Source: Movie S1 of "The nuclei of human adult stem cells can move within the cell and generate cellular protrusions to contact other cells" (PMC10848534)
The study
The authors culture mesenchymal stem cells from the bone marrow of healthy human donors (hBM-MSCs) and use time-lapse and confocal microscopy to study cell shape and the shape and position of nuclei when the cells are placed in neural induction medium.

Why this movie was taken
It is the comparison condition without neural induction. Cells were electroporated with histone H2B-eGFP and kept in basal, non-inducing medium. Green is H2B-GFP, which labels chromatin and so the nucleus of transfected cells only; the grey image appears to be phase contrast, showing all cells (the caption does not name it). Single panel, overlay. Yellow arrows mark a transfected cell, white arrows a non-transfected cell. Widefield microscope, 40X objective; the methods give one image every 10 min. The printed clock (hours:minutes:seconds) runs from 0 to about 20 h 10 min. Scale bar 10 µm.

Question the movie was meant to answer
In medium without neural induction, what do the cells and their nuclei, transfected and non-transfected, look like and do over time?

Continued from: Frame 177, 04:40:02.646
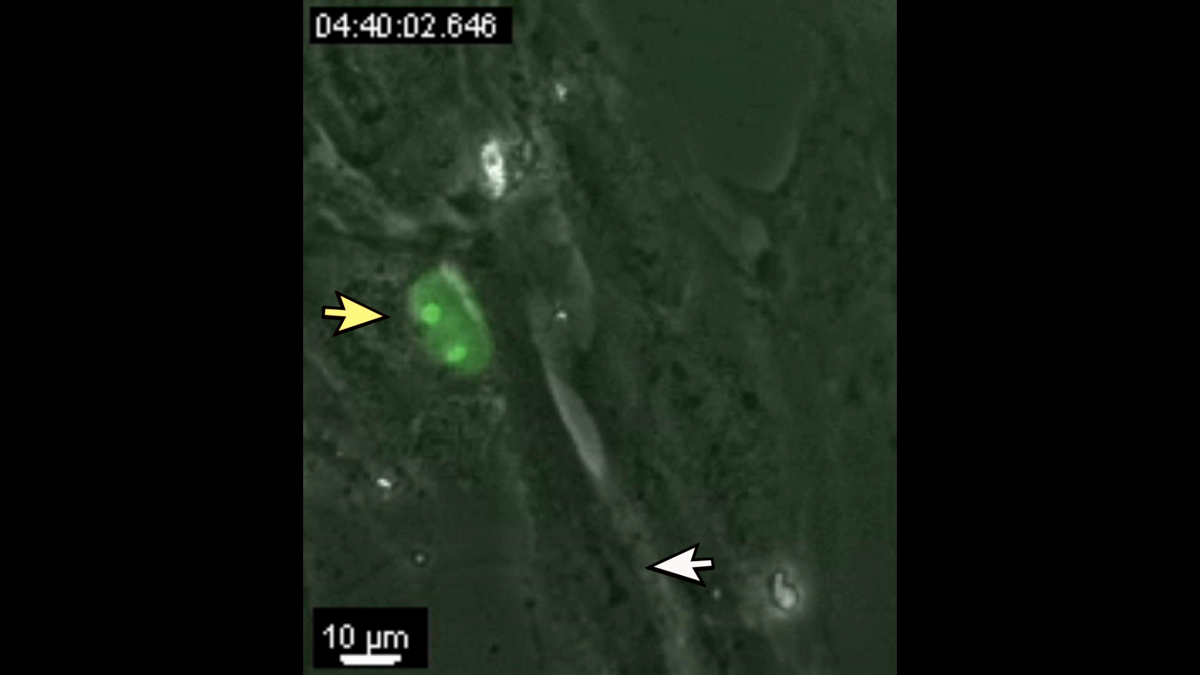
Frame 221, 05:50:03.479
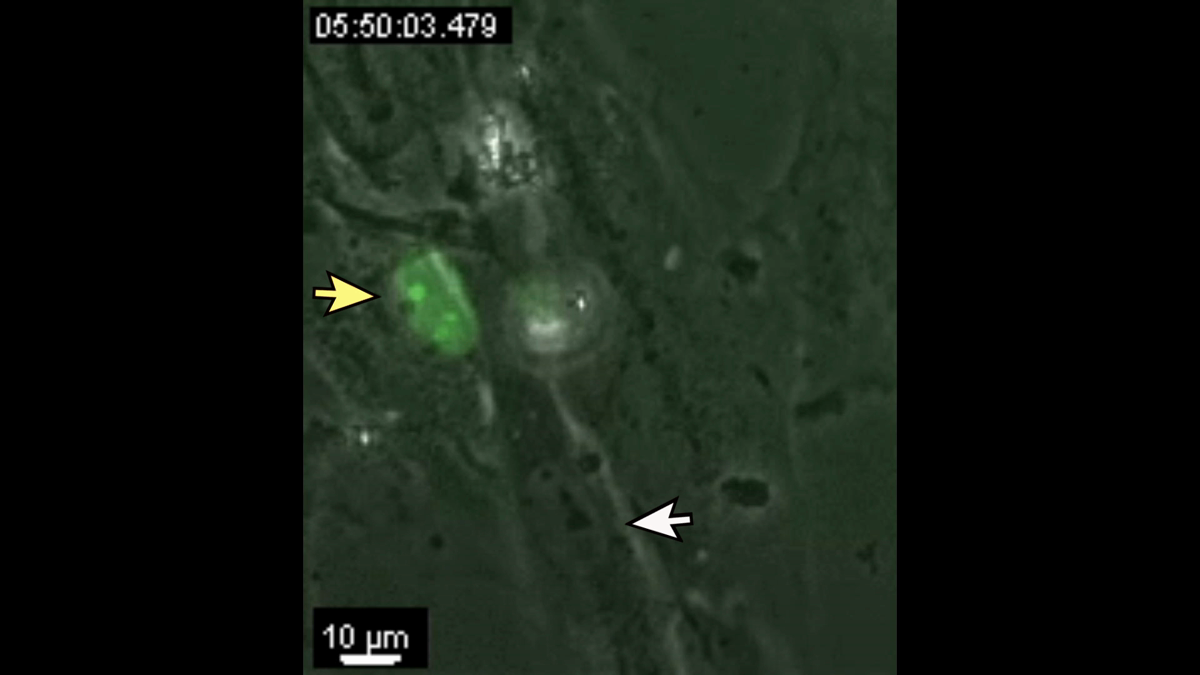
The non-transfected cell now carries its nucleus a long way along its axis, toward the vesicle-rich, bright body near the transfected cell. Its dark nucleoli advance about 15 µm in 70 minutes, some 11–13 µm more than the layer shifts, and keep much the same arrangement beneath a smooth, domed nuclear border visible from about 05:10. The nucleus therefore travels as an intact body, by transport within the cell, by migration of the cell, or both; neither transfection nor induction is needed.

The transfected cell, by contrast, has stopped turning its nucleus. The two main H2B-GFP foci keep almost the same alignment, and the nucleus creeps only about 2 µm relative to the layer, still an elongated oval along the marginal ridge. The lower focus now looks ring-like, with dark, probably nucleolar gaps nearby; slightly different focus could explain that, so chromatin reorganisation is not established.

The slender neighbour's spindle-shaped body thins into a narrow strand by about 05:10, and the pale margin I called a spreading lamella fades. The cell is probably flattening or extending, with retraction possible. The vesicle-rich body broadens into a granular patch, which fits respreading but also a tightly packed vesicle cluster. The stationary refractile body loses its halo between 05:10 and 05:20, when a dark inclusion becomes evident there. Rounded visitors still come and go, including a weakly labelled one now over the slender cell.

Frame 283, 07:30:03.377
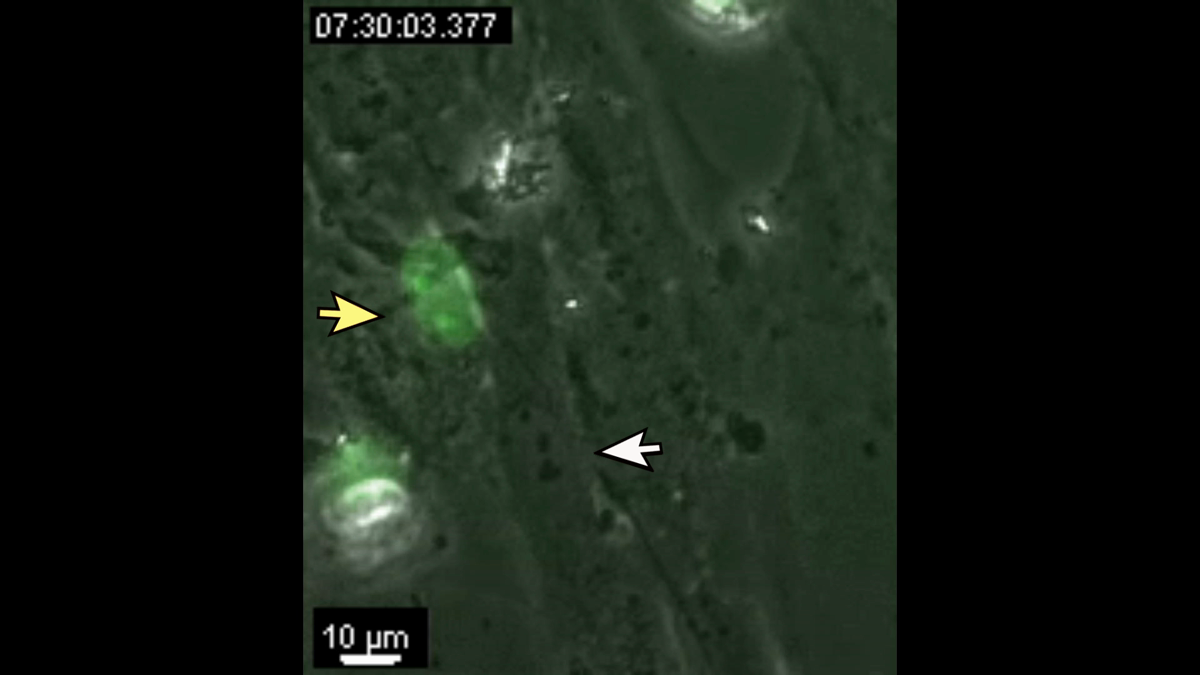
The non-transfected cell keeps carrying its nucleus along its long axis, but more slowly, and stops at about 07:20. Its dark nucleoli advance about 9 µm in 90 minutes, without an obvious jump, and a faint oval outline surrounds them for part of the time. A dark inclusion in the neighbouring territory travels about 10 µm the same way. A dark, round body along the phase-bright strand beside the nucleus slides about 11 µm the opposite way, and the granular, vesicle-rich patch also drifts slightly that way. This is therefore not one shift of the whole field: the spread cells are probably sliding past one another, and nuclear transport within the cell may add to that.

The strand itself holds until about 06:50, then fades, probably as that margin flattens.

The transfected nucleus hardly moves and stays oval along its ridge, extending its pause. Its upper focus turns irregular only at the end, so focus is a likelier cause than chromatin reorganisation. Rounded visitors continue, including a labelled one newly lying near this cell.

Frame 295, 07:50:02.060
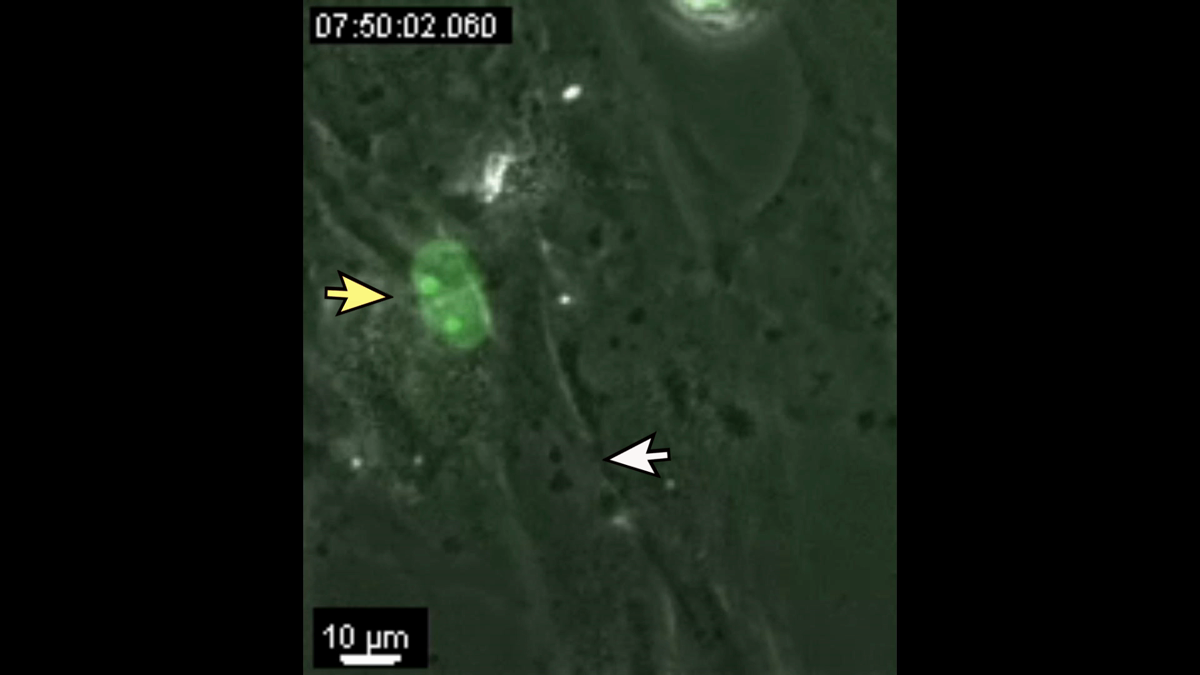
The non-transfected cell has reversed its nucleus. Its nucleoli, inside an oval outline clearest at 07:40, stop and move about 2–3 µm back along the path they had just travelled, keeping their arrangement, so the nucleus reverses as an intact unit. Across the cell boundary, the dark inclusion and a nearby bright speck keep moving the earlier way by about 2–3 µm. Cells and their contents are therefore sliding in opposite directions, rather than the whole field turning back. In glioma cells and primary fibroblasts confined to narrow tracks, nuclei also reverse direction by themselves, driven by dynein or actomyosin depending on cell type (PMC3972233); whether such motors or movement of the whole cell act here is not shown. A thin phase-bright edge sharpens along that boundary, perhaps where the margins push together and thicken, although focus may contribute.

The transfected nucleus shifts only about 2 µm and stays oval. Its two main H2B-GFP foci keep their positions and become round and crisp again. Their recovery supports a focus effect behind the earlier irregularity, rather than chromatin reorganisation.

The labelled visitor beside this cell leaves by 07:40, and another passes through within about ten minutes; neither visibly disturbs the attached layer.

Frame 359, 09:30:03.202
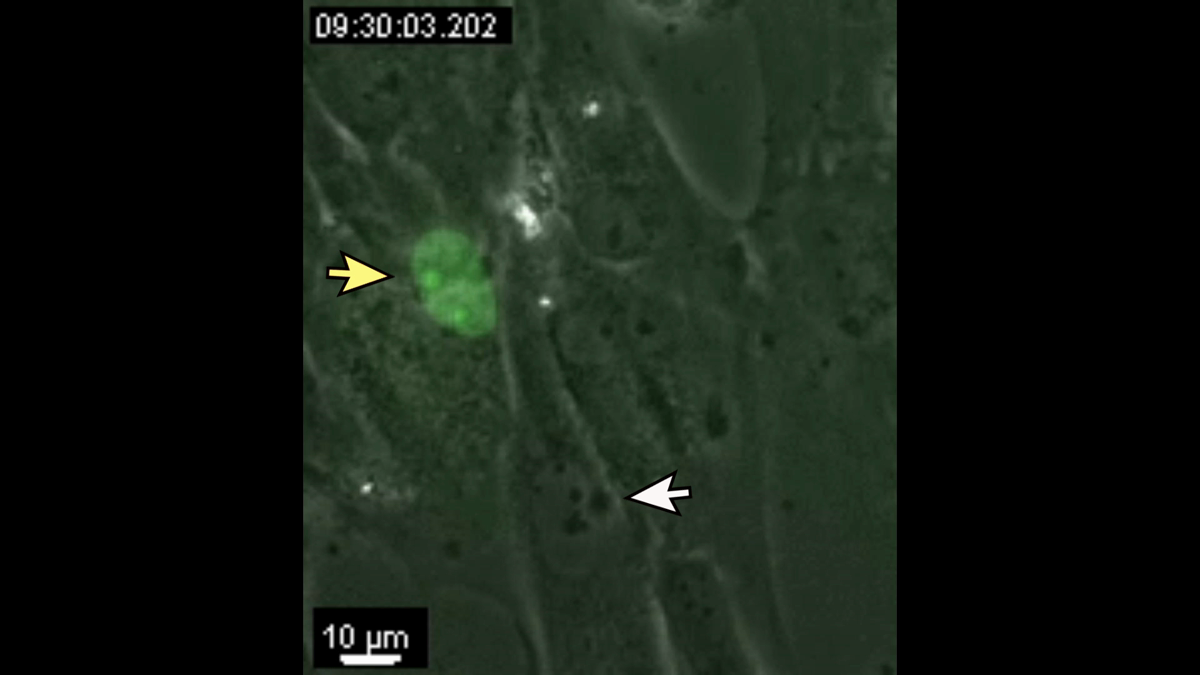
The non-transfected cell keeps moving its nucleus back the way it came, undoing much of its earlier advance. Its nucleoli travel about 7 µm in 100 minutes, fastest early and late, with a pause around 08:50. They close in on a dark spot that shows little net movement, so that spot is probably outside the nucleus.

Meanwhile the bright, vesicle-rich body beside the transfected cell moves about 8 µm in the same direction, faster than its earlier slow drift that way. From about 08:40 its granular patch draws out into a narrow, vesicle-lined process, which suggests the cell is elongating or retracting a margin. The smooth, granule-free area farther along narrows steadily to a blunt tip; this could be a retracting lamella or a cell-free gap being closed by its neighbours.

The transfected nucleus shifts only about 2 µm and tilts slightly, keeping its H2B-GFP foci, while the marginal ridge no longer crosses its flank. Nuclei newly visible in neighbouring unlabelled cells may owe partly to focus.

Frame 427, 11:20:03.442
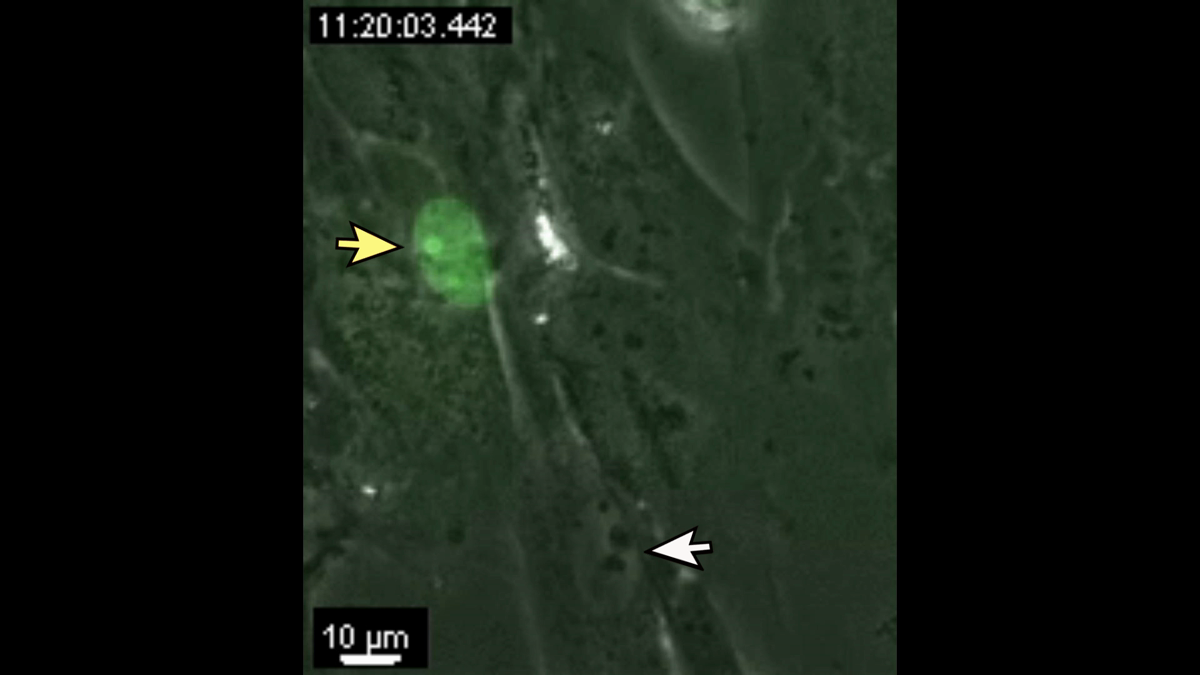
The two marked nuclei now travel in opposite directions, so the cells are moving actively rather than the field drifting. After hours of creeping, the transfected nucleus advances about 5–6 µm, steadily, away from its granular cytoplasm. It turns slightly upright until 10:40, then tilts part of the way back, and its notched flank has smoothed into a more regular oval by 10:40, probably because local pressure eased. Its two main H2B-GFP foci keep their arrangement, although the lower one dims at the end, possibly through focus. The marginal ridge sharpens around 10:20 and now meets the nucleus's trailing flank. Tension there could help guide the nucleus, but a neighbour's edge pushing in is possible.

The non-transfected nucleoli move together about 9 µm along that cell's axis, still in the reversed direction, so its transport continues without transfection or induction. The vesicle-rich neighbour moves about 5 µm the same way, packing its vesicles into a dense streak behind which a process tapers, consistent with elongation.

A refractile body at the field's edge persists from about 10:00, unlike most visitors, so it may be a tethered, rounded cell.

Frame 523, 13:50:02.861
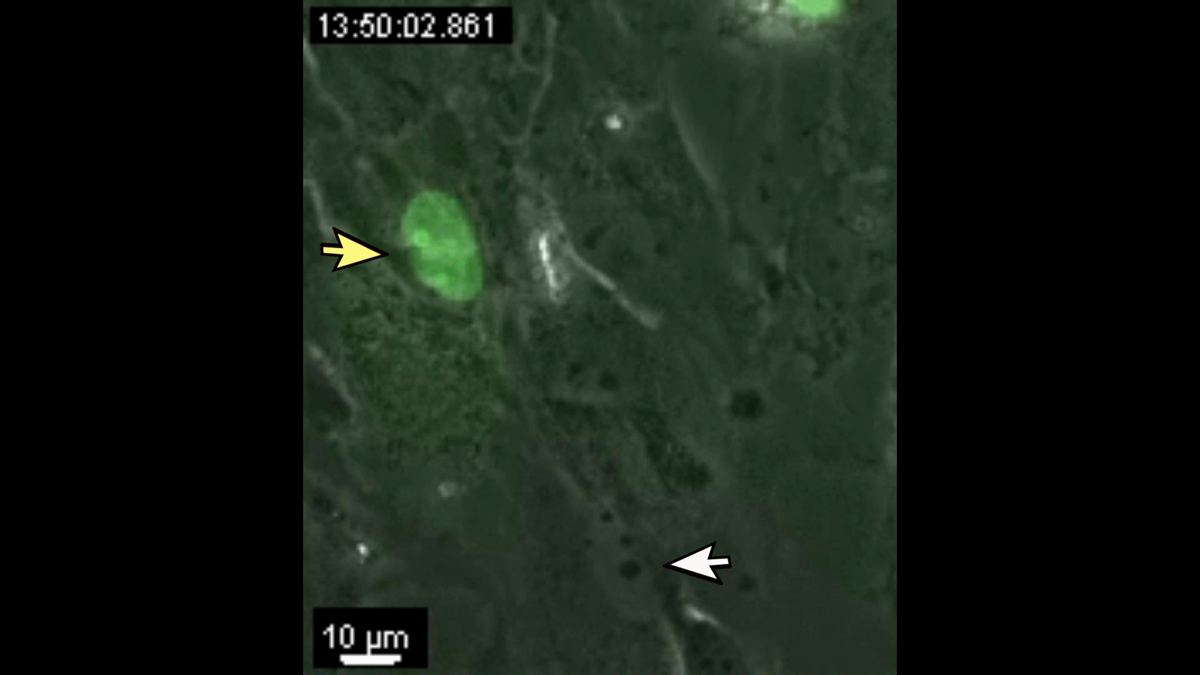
The transfected cell has stopped advancing its nucleus. The H2B-GFP oval shifts only about 2 µm in 150 minutes, keeps nearly the same tilt and keeps its two main foci. A pale band now crosses it beside a slight indentation, perhaps a shallow nuclear fold, though focus could produce both. The adjoining ridge fades, returns around 13:00 and fades again, so marginal tension may fluctuate without displacing the nucleus.

The non-transfected nucleus also slows: its nucleoli advance only about 2 µm, showing that its transport is intermittent too.

The vesicle-rich neighbour keeps remodelling. Its vesicles narrow into a thinner streak, while a nearby phase-bright process shortens by 12:30, then lengthens and thickens into a blunt-ended extension. A dark, round body about 5 µm across, evident from 12:40, moves roughly 6 µm between 13:00 and 13:50; it is possibly a vacuole carried by a cell.

Strong H2B-GFP appears at the field's edge between 13:10 and 13:20, too quickly for synthesis. A labelled cell probably moved into view, perhaps the supposedly tethered one exposing its nucleus.

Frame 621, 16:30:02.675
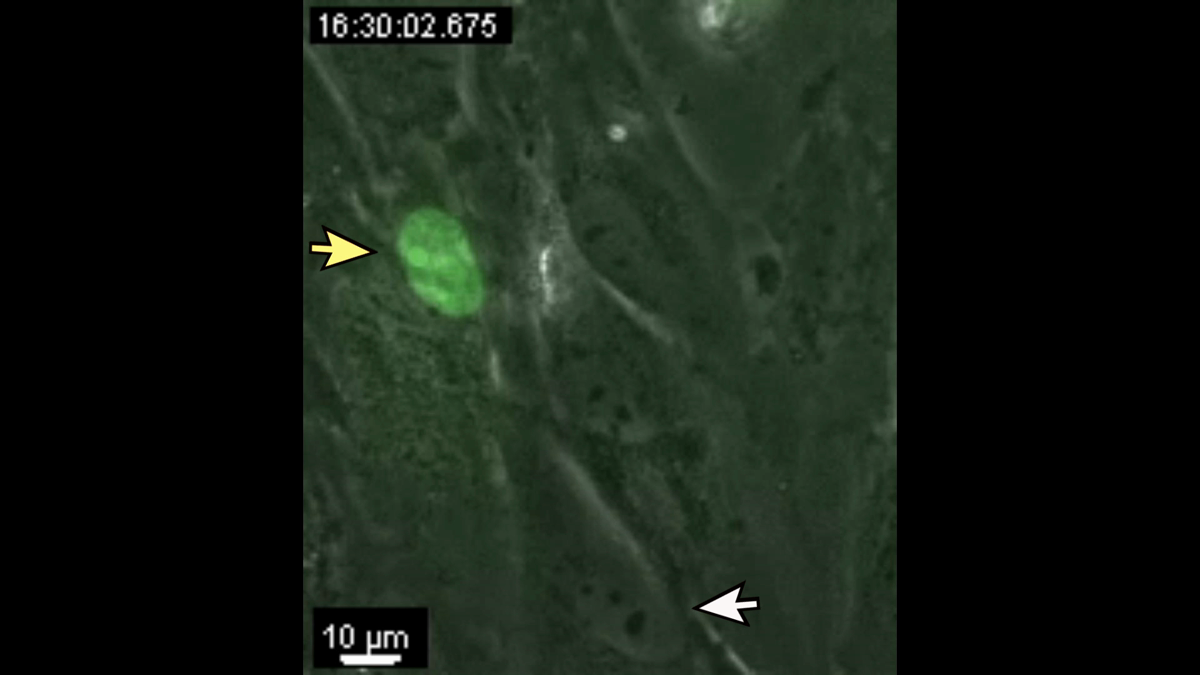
The non-transfected cell moves its nucleus again and also turns it. Its nucleoli advance about 8 µm beyond the shift seen in the layer, part of it by 14:20 and much of the rest after 15:40. They keep their spacing while their arrangement rotates roughly 30°, so the nucleus turns nearly as a rigid unit, as the transfected one did earlier. Rotation therefore requires neither H2B-GFP nor induction. The margin beside it brightens and fades repeatedly; tension there may guide the turn.

The transfected nucleus stays almost still. Its pale band and indentation persist, favouring a real fold or stable chromatin feature over a brief focus effect. A rounded visitor near it at 15:40 leaves by 15:50 without visibly disturbing it.

The vesicle-rich neighbour's blunt process fades around 15:10, then returns as a thinner, tapered margin, consistent with retraction and re-extension. The dark round body dims at 14:40 and is gone from its place by 14:50, perhaps through vacuole collapse or defocus. At the field's edge, strong H2B-GFP disappears between 15:10 and 15:20 while a refractile body remains; the labelled nucleus probably moved out of view.

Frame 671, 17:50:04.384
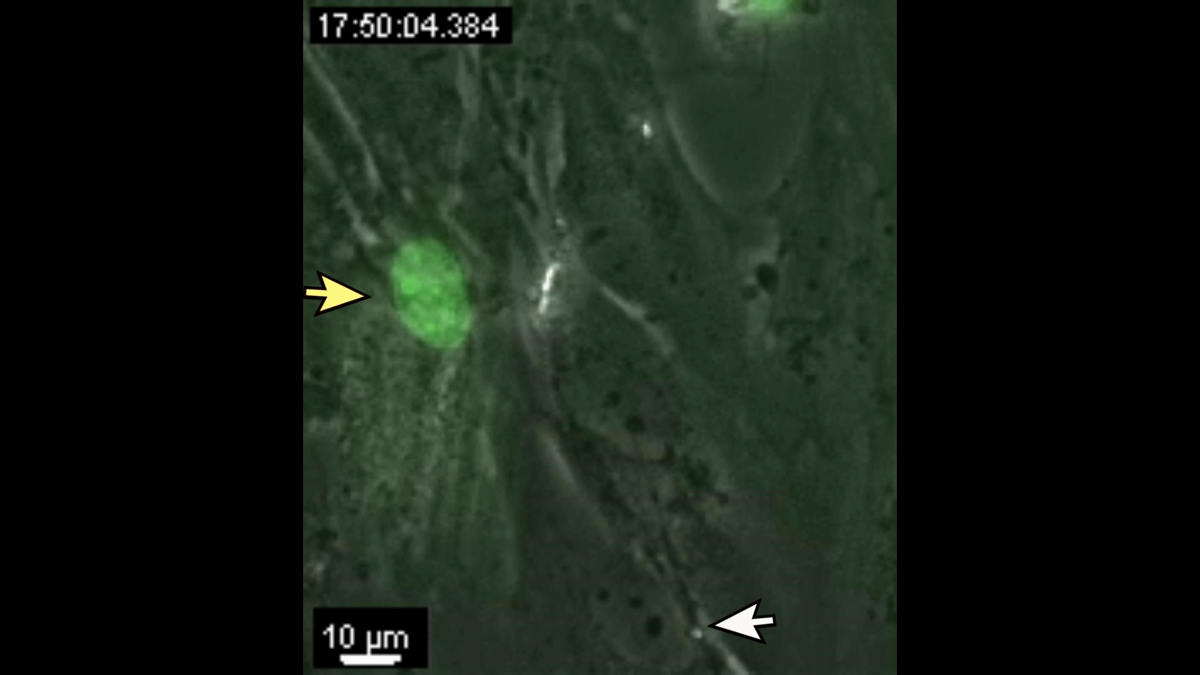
The transfected cell moves its nucleus again after its long pause, now back toward its granular cytoplasm. The H2B-GFP oval advances about 5 µm, roughly 4 µm more than nearby nuclei move in that direction, gradually and then faster after 17:10. It stands slightly more upright but stays smooth and oval. In the last ten minutes the granular cytoplasm ahead shows lengthwise streaks, and phase-bright strands lie behind the nucleus. Aligned stress fibres or organelles could give the streaks, but their sudden appearance makes a change of focus, or overlapping neighbours, at least as likely. The pale nuclear bands last until 17:30, then give way to a mottled pattern; a fold may have flattened, or focus may have changed.

The non-transfected nucleoli move only about 3 µm, much like those of a neighbouring nucleus, so they are probably carried with the layer.

H2B-GFP reappears at the field's edge from about 17:20 beside the lasting refractile body, supporting a nucleus moving in and out of view. The smooth area beneath it now has a rounded front, making a lamella likelier than a gap.

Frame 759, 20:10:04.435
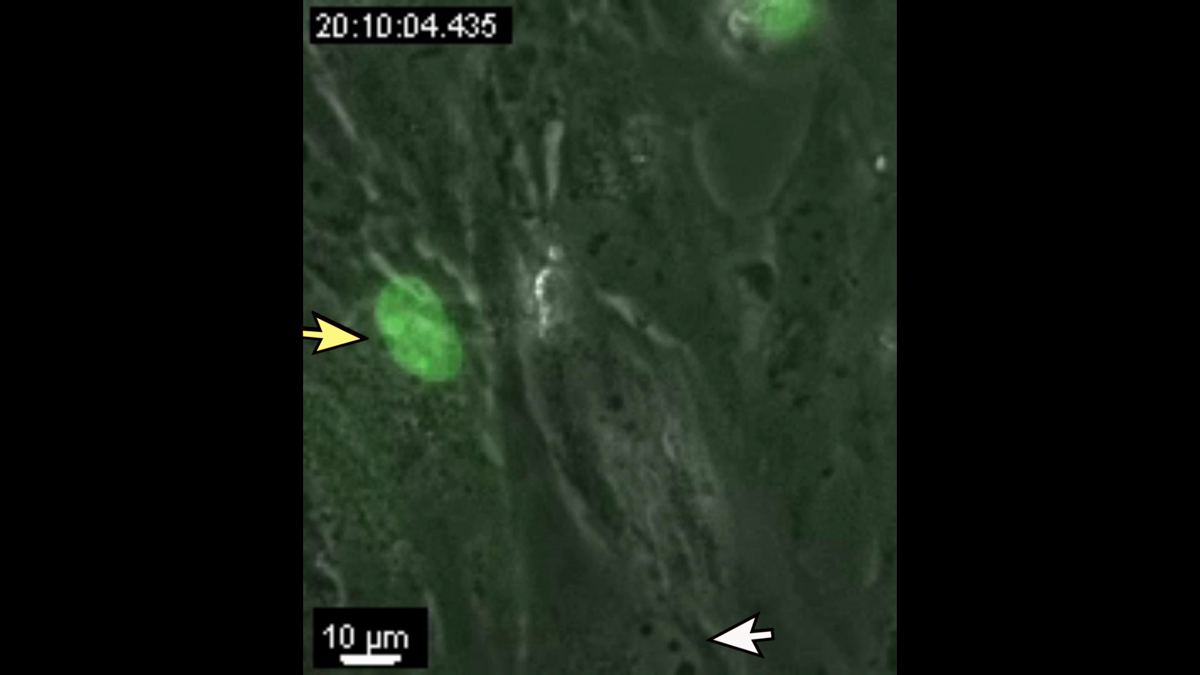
Both marked cells are still moving their nuclei. The transfected nucleus first tilts, then after about 18:40 advances steadily, roughly 5–6 µm in all, away from the phase-bright strands and toward its granular cytoplasm. It stays oval. The dark H2B-GFP band returns by 18:20, so its earlier loss was probably a focus effect rather than a flattened fold. The cytoplasmic streaks are already gone at 18:00, so they were probably a focus effect too.

The non-transfected nucleoli travel about 9 µm along their cell's axis, while a neighbouring nucleus shifts only about 1 µm. Nuclear transport or cell migration has therefore resumed. That neighbour gains streaks and sharper margins only in the last ten minutes, so focus is again likely, though contraction and thickening are possible.

At the field's edge, H2B-GFP and the refractile body move in and out together, fitting one tethered, rounded cell with unresolved chromatin.

Over 20 hours without induction, both marked nuclei thus move intermittently and stay flat and oval, with no visible division or rounding up of either cell.

